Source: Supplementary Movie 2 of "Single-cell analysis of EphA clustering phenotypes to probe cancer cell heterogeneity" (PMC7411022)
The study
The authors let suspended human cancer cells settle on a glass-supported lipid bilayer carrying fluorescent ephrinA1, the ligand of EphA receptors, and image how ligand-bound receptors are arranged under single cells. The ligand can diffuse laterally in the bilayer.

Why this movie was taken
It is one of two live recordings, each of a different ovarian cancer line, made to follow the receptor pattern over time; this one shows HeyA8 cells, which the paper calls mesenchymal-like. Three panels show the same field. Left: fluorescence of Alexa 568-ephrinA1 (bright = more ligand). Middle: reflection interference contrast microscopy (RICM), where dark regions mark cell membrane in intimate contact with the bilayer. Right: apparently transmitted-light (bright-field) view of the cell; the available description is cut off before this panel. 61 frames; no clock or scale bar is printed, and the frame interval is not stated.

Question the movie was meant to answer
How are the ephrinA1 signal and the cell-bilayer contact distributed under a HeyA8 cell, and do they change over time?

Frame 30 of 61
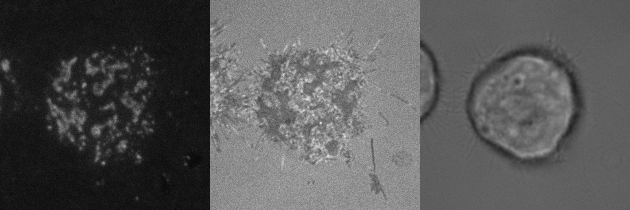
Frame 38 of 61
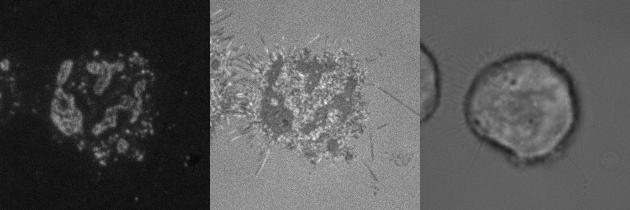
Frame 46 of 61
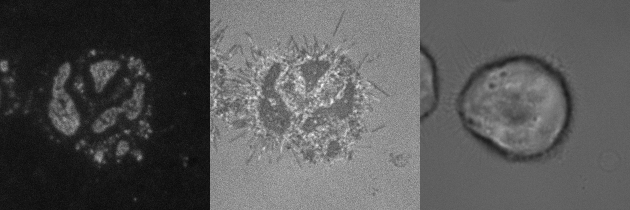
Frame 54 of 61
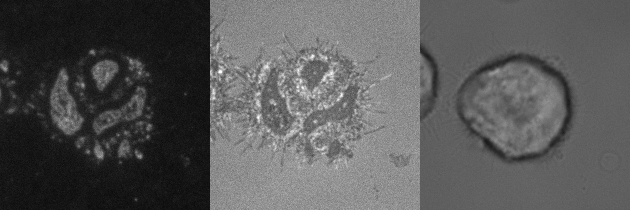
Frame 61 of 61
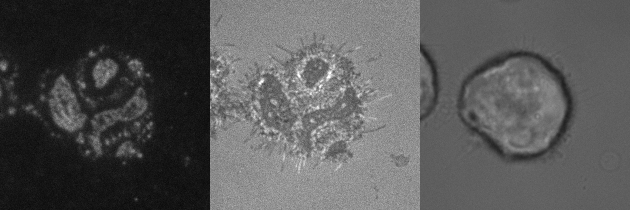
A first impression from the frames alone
A hole in a fluid-looking domain stays in one place while the domain reshapes around it. Frames: a bright RICM spot becomes enclosed by tight contact at about frames 35-37, shrinks, and is still there at frame 61. By eye it stays nearly in the same position although the domain fuses, fills its notch, draws back its tip and becomes blunt. Inference: a simple fluid sheet with border tension should close a small hole or carry it along, so this one is probably held open or pinned by a trapped bulky-glycoprotein pocket, an actin or endocytic structure, a fluid blister, or a local bilayer or glass feature. The earlier notes mention persistent spots but not this immobility.

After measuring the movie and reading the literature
A small gap persists in a half-still patch
In one cancer cell, a sub-micron gap in a patch of receptor-ligand contact stays put while the far tip of the patch draws back, but the patch material around the gap is equally still, so nothing special has to be pinning it.

What cannot be tested comes first: the movie has no actin, clathrin, lipid or glycocalyx label and no view of the bare bilayer site, so no cause for the hole is established. This is one hole in one domain of one cell.

When a HeyA8 cell settles on an ephrinA1 bilayer, its receptor clusters fuse into large tight-contact domains. In the domain facing the neighbouring cell, a bright RICM spot stays in place while the domain changes shape. The spot is real: it is followed in 29 of 29 frames and has a matching ligand minimum, so the cell membrane stands off there and ligand is poor. From frame 37 to 60 its position has no trend (SD 0.7-0.8 px, about 0.1 µm), while the tip retracts at 0.57 px per frame.

Two facts change the meaning. The hole is not born at frames 35-37: from about frame 12 it is an open gap between two arms at almost the same height, and fusion of the arms closes the ring. And the domain does not flow past it. Ligand texture moves 10-12 px at the tip, 2 px at y=95 and about nothing from there to the base; with the hole masked out, its ring is as still as the hole, within about 2 px. The method recovered an imposed 4.5 px shift as about 4 px. The reshaping is local to tip and notch, so an unpinned hole would also stay put. A second stand-off spot, in another domain, drifts about 7 px over the same frames, partly with its surroundings. That speaks against a substrate pin for that spot; for this hole a pin is merely unnecessary.

Does the hole resist closing? Its RICM area falls from about 76 to 57 px at enclosure and then changes little, and two neighbouring open gaps filled. But enclosed fluorescence area went on falling, from 90 to 51 px, and the widths lie near the resolution limit. In the census 17 enclosed holes appeared: 10 ended, 7 remained, and of those 3 shrank, 3 grew and 1 was flat. Slow closure is supported for this hole; arrest, and a general rule, are not.

The simplest account is a leftover gap in a stationary part of the domain. Trapped glycoprotein or fluid, or an actin structure, may slow its closure; these are inferences.

The paper shows this cell in Fig 2b and similar dark spots in Figs 1e and 3a without comment. PEO1 forms no domain in which to look. Heterogeneous, size-excluding contacts on bilayers are known. What is left is a modest new case of a known kind.

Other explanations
Fillers and rivals, not exclusive of the main account. 
1. Trapped bulky glycoprotein or fluid pocket slowing closure: about 40%. For: ligand-poor, raised, persists after enclosure. Against: still shrinking in fluorescence (90 to 51 px), 3 of 7 late holes grow rather than settle; no label. 
2. Actin or endocytic structure holding it: about 20%. For: EphA2 clusters recruit NCK:N-WASP (PMC8397371). Against: no channel; nothing matching in transmitted light, where cell texture shifts sideways late while the hole does not. 
3. Bilayer or glass defect: about 8%. Against: site unremarkable in frames 1-3 (RICM z -0.07, ligand z -0.33; cell already there, noisy); another spot drifts 7 px, which argues against pins for that spot only. Not excluded for this one. 
4. Simple fluid sheet with line tension: about 10%. Against: persistent texture, slow closure. For: the hole does keep shrinking, and no viscosity or closure time is known. 
5. RICM fringe or display artefact: about 3%. Against: independent ligand minimum, no duplicate frames.

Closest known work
Nearest opened: PMC8397371 (passages), ephrinA1:EphA2 clusters on mobile versus immobile ligand; clusters recruit Grb2:SOS and NCK:N-WASP. Same receptor and assay family; no hit for RICM, hole or void in the passages. PMC7091464 (passages), T-cell contacts on bilayers are heterogeneous in topography and protein density and exclude or trap probes; same principle, other cell and scale, no tracked gap. Not opened, abstract only: PMC8488633, PMC12752613, PMC5739539, PMC9163104. Left as new: only the time course of one enclosed gap (pre-existing, co-still with its ring, slow closure) in an EphA domain; ten searches in the open part of PubMed Central.

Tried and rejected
Stage drift: debris <=1 px, outer spots <=1.5 px. Duplicate frames: none. Full arrest at a fixed size, my own first reading: withdrawn, because enclosed fluorescence area keeps falling and widths are near the resolution limit. 'Trapped pockets in general settle at one size': rejected, 3 of 7 late holes grow and 10 of 17 end. Whole-domain affine contraction as null: unsuitable, shortening is confined to the tip side. Domain centroid at frames 33-35, 60, 61: mask merges neighbours, not used. Hole track split at frame 44-46 in a check is the 3 px linking radius; a check follows it throughout. Moving right-domain spot: its ring moved +3.6 to +4.1 px in y against +4 to +6 for the spot, so co-motion is partial.

